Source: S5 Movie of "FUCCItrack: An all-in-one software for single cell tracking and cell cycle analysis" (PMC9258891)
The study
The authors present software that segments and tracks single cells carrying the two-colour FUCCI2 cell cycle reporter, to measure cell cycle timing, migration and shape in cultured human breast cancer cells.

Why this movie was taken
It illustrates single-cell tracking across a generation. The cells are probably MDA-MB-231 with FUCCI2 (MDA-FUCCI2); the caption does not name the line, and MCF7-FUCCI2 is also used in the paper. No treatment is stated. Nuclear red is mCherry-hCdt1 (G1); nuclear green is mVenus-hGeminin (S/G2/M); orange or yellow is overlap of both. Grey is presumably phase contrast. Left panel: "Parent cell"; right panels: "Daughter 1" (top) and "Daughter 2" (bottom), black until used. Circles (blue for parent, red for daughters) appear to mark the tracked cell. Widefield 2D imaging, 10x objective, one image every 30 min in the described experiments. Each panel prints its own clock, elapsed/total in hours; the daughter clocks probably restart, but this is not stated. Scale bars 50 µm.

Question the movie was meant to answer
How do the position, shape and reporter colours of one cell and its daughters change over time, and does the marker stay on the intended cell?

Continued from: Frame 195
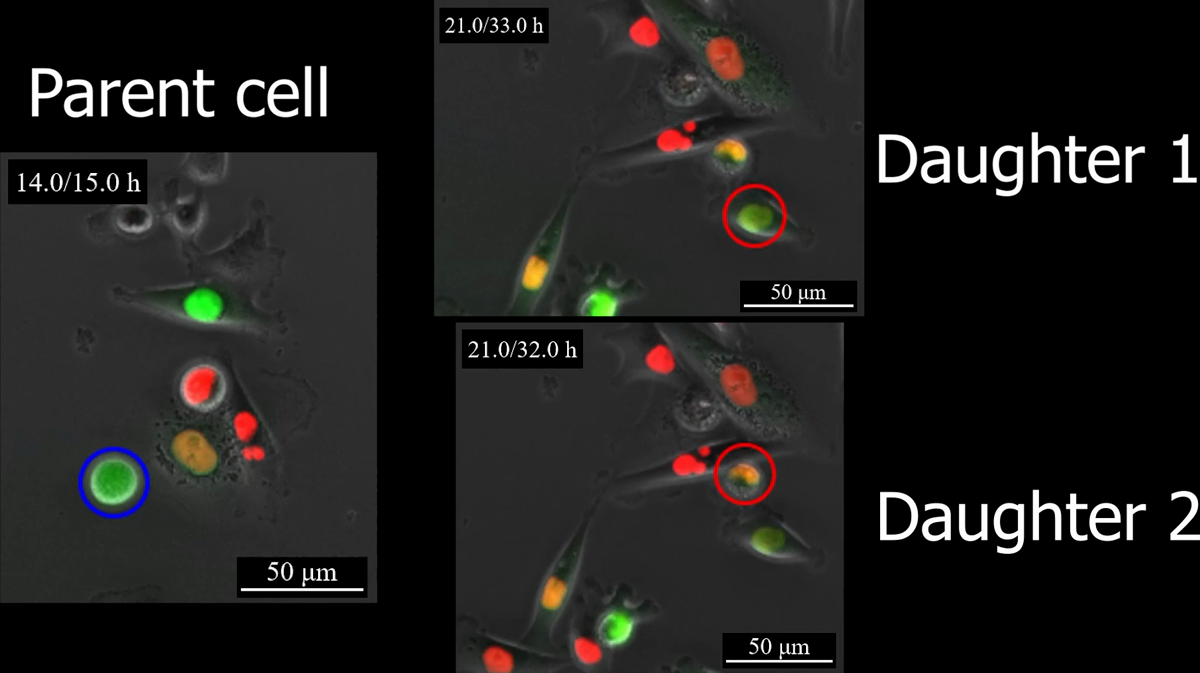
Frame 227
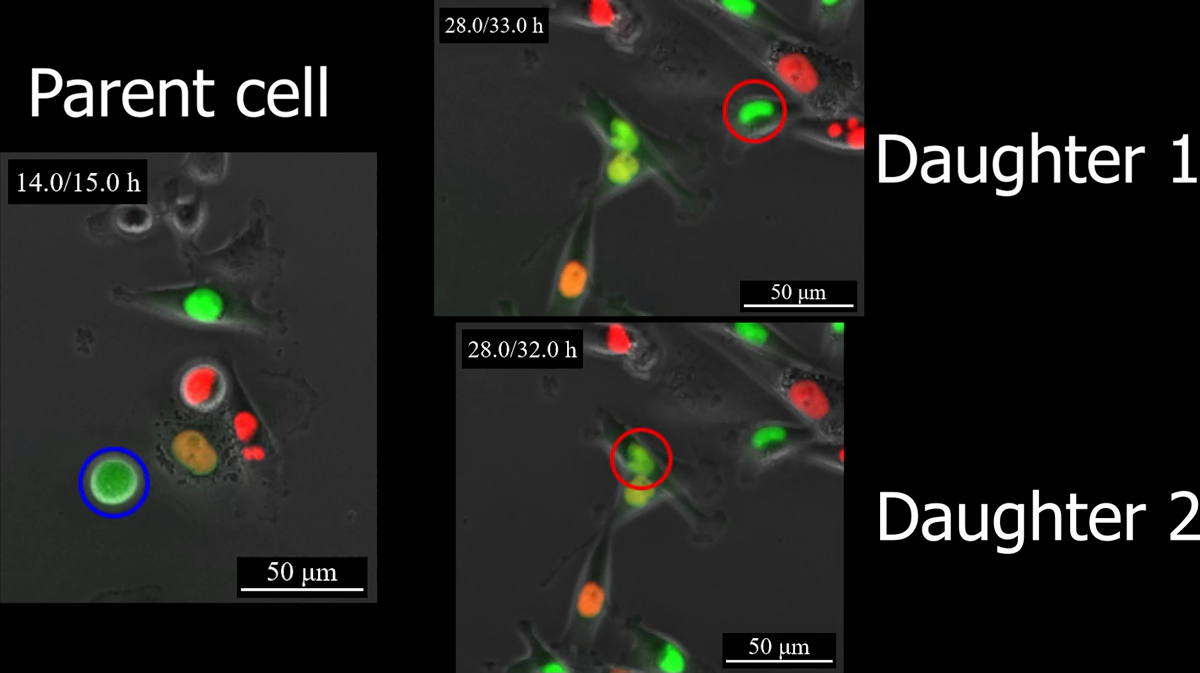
Both daughters are moving deeper into S phase, with Daughter 1 still ahead. Daughter 1 clears most of its remaining hCdt1 by about 23.5 h and carries bright hGeminin alone from about 26 h, so it is probably in late S or G2. Daughter 2 passes from overlap to hGeminin-dominated overlap but at 28 h has only reached the balance Daughter 1 showed near 22.5 h, so the lag at S entry has widened from roughly 3.5 to 5.5 h.

The sisters exchange shapes as they pass the cell with nuclear pieces around 24.5 h. Daughter 2 spreads and its nucleus becomes notched, while Daughter 1 rounds up with a crescent nucleus. This could suggest a track swap, but a swap would require abrupt loss of hCdt1 in one cell and its return in the other. Daughter 1's confined hGeminin argues against mitosis.

Daughter 2's spindle-shaped neighbour also gains hGeminin, and a nearby hCdt1 cell begins to. The large spread cell remains hCdt1-dominated and undivided, supporting its G1-like return.

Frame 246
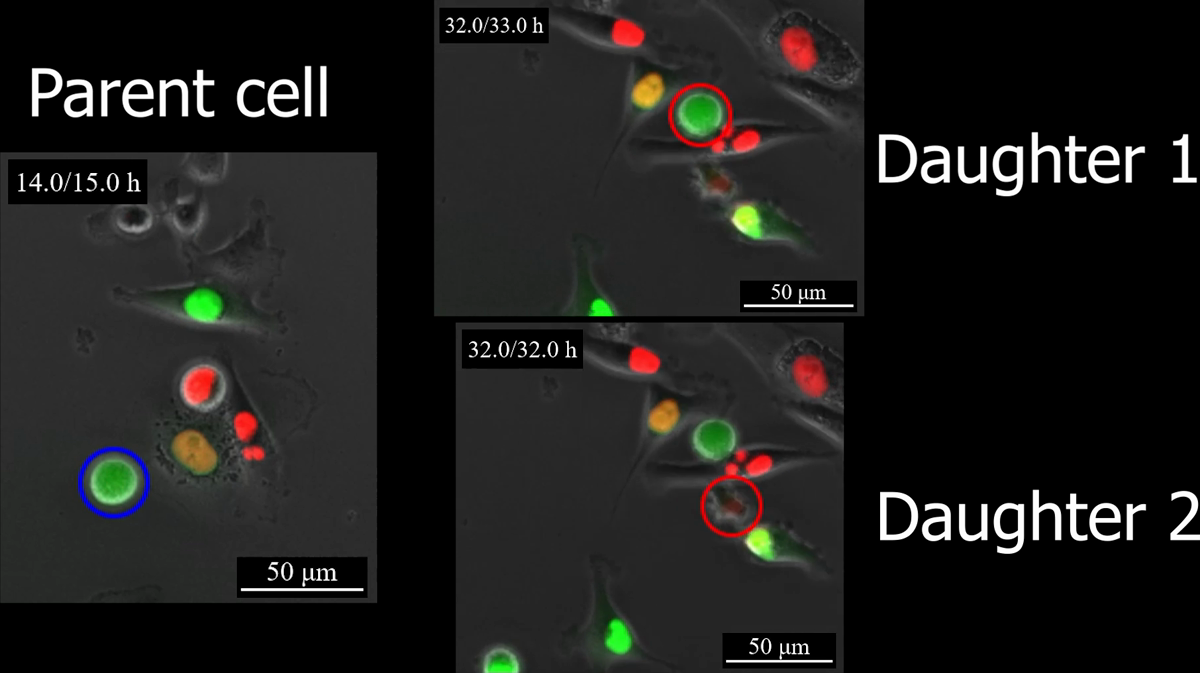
Daughter 1 enters mitosis by 32 h. Its hGeminin is still a compact nucleus at 30 h, becomes more diffuse from 30.5 h while the cell rounds, and by 32 h evenly fills a smooth sphere, as in its parent, so its nuclear envelope has probably broken down. This comes about 31.5 h after the pair first appeared, with roughly 17 h since hGeminin returned.

Daughter 2's marker jumps to another cell between 30 and 30.5 h. The true Daughter 2, its hGeminin share climbing smoothly, is the hGeminin-rich cell left just outside the marker; the circled cell is its spindle-shaped partner, whose larger hCdt1 share is unchanged across the jump.

That partner also appears to divide. At 31.5 h it is a sphere filled with hGeminin and some residual hCdt1, and within 30 min the circled body is ragged, with hGeminin near background and a faint hCdt1 patch, just like the parent's daughters half an hour after their sphere. The second daughter probably lies over the real Daughter 2, where a phase-bright body and extra hCdt1 appear in the same interval. Collapse and death cannot be excluded from one frame, but another sphere with residual hCdt1 gave two hCdt1 cells earlier. Daughter 2 itself is probably still in S or G2, so the 32 h track length is not its cycle time.

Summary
APC/C-Cdh1 keeps hGeminin low from late mitosis through G1, so hCdt1 builds up alone. At S entry hGeminin returns while SCF-Skp2 removes hCdt1, so the two overlap before hGeminin alone marks later S, G2 and early mitosis.

The parent begins with mainly hCdt1, is hGeminin-dominated by 6.5 h and keeps only a faint hCdt1 residue by 13.5 h. At 14.0 h hGeminin fills its smooth, spherical body without loss of total signal, consistent with nuclear envelope breakdown. On the restarted daughter clocks it is still undivided at 0 h; by 0.5 h two cells have lost hGeminin and show faint hCdt1, as expected once APC/C is active.

Both daughters re-attach and remain in G1 for many hours. Daughter 1 regains hGeminin by about 15 h and Daughter 2 by about 18.5 h, and the lag widens to about 5.5 h during S. Daughter 1 carries hGeminin alone from about 26 h and is in mitosis by 32 h, its division not shown. Daughter 2 is still in interphase, probably S or G2. The cell circled as Daughter 2 at the end is a neighbour that probably divides between 31.5 and 32 h.

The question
The movie answers partly. The parent and Daughter 1 show a coherent sequence: hCdt1, overlap, hGeminin, then a rounded cell filled with hGeminin (14.0 h for the parent, 32.0 h for Daughter 1). Rounding alone does not mark mitosis, because the parent was rounded through S phase. Both daughters migrate and alternate between compact and stretched shapes, and they differ in S entry.

The marker appears reliable for the parent and, after the sisters separate, for Daughter 1. Identities are less certain while the sisters overlap at 2 to 4 h. Daughter 2's marker jumps to its partner between 30 and 30.5 h, as the smooth reporter histories of the two cells show, so the end of that track and its length do not belong to Daughter 2.

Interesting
The large spread cell enters S, becomes hGeminin-rich by about 5.5 h on the daughter clocks, then returns to hCdt1-dominated signal by 21 h without visible division, keeping one large nucleus. It may have skipped mitosis and become polyploid or arrested; G2 damage can cause this in other human cells (PMC12316910). The reversal is secure, the cause is not. DNA content, EdU and a Cdh1 or Cdk1 activity reporter would test it.

The cell with separate nuclear pieces stays hCdt1-positive and motile throughout, suggesting long G1 arrest after faulty mitosis. The arrest is fairly secure; its origin is a guess, since the pieces might be lobes of one nucleus. Lamin and histone imaging, EdU and p21 staining would help.

One hGeminin-filled cell stays spherical from 8 to 16.5 h, whereas the parent passes from a confined nucleus to two daughters in about one to two hours. It then loses its signal, and the bodies left behind never gain hCdt1. Prolonged mitotic arrest ending in death is likely, with moderate confidence because it is briefly hidden and drifts. The circled neighbour at 32 h, by contrast, looks like a division with residual hCdt1. Histone, caspase and faster imaging would separate division from death in both.

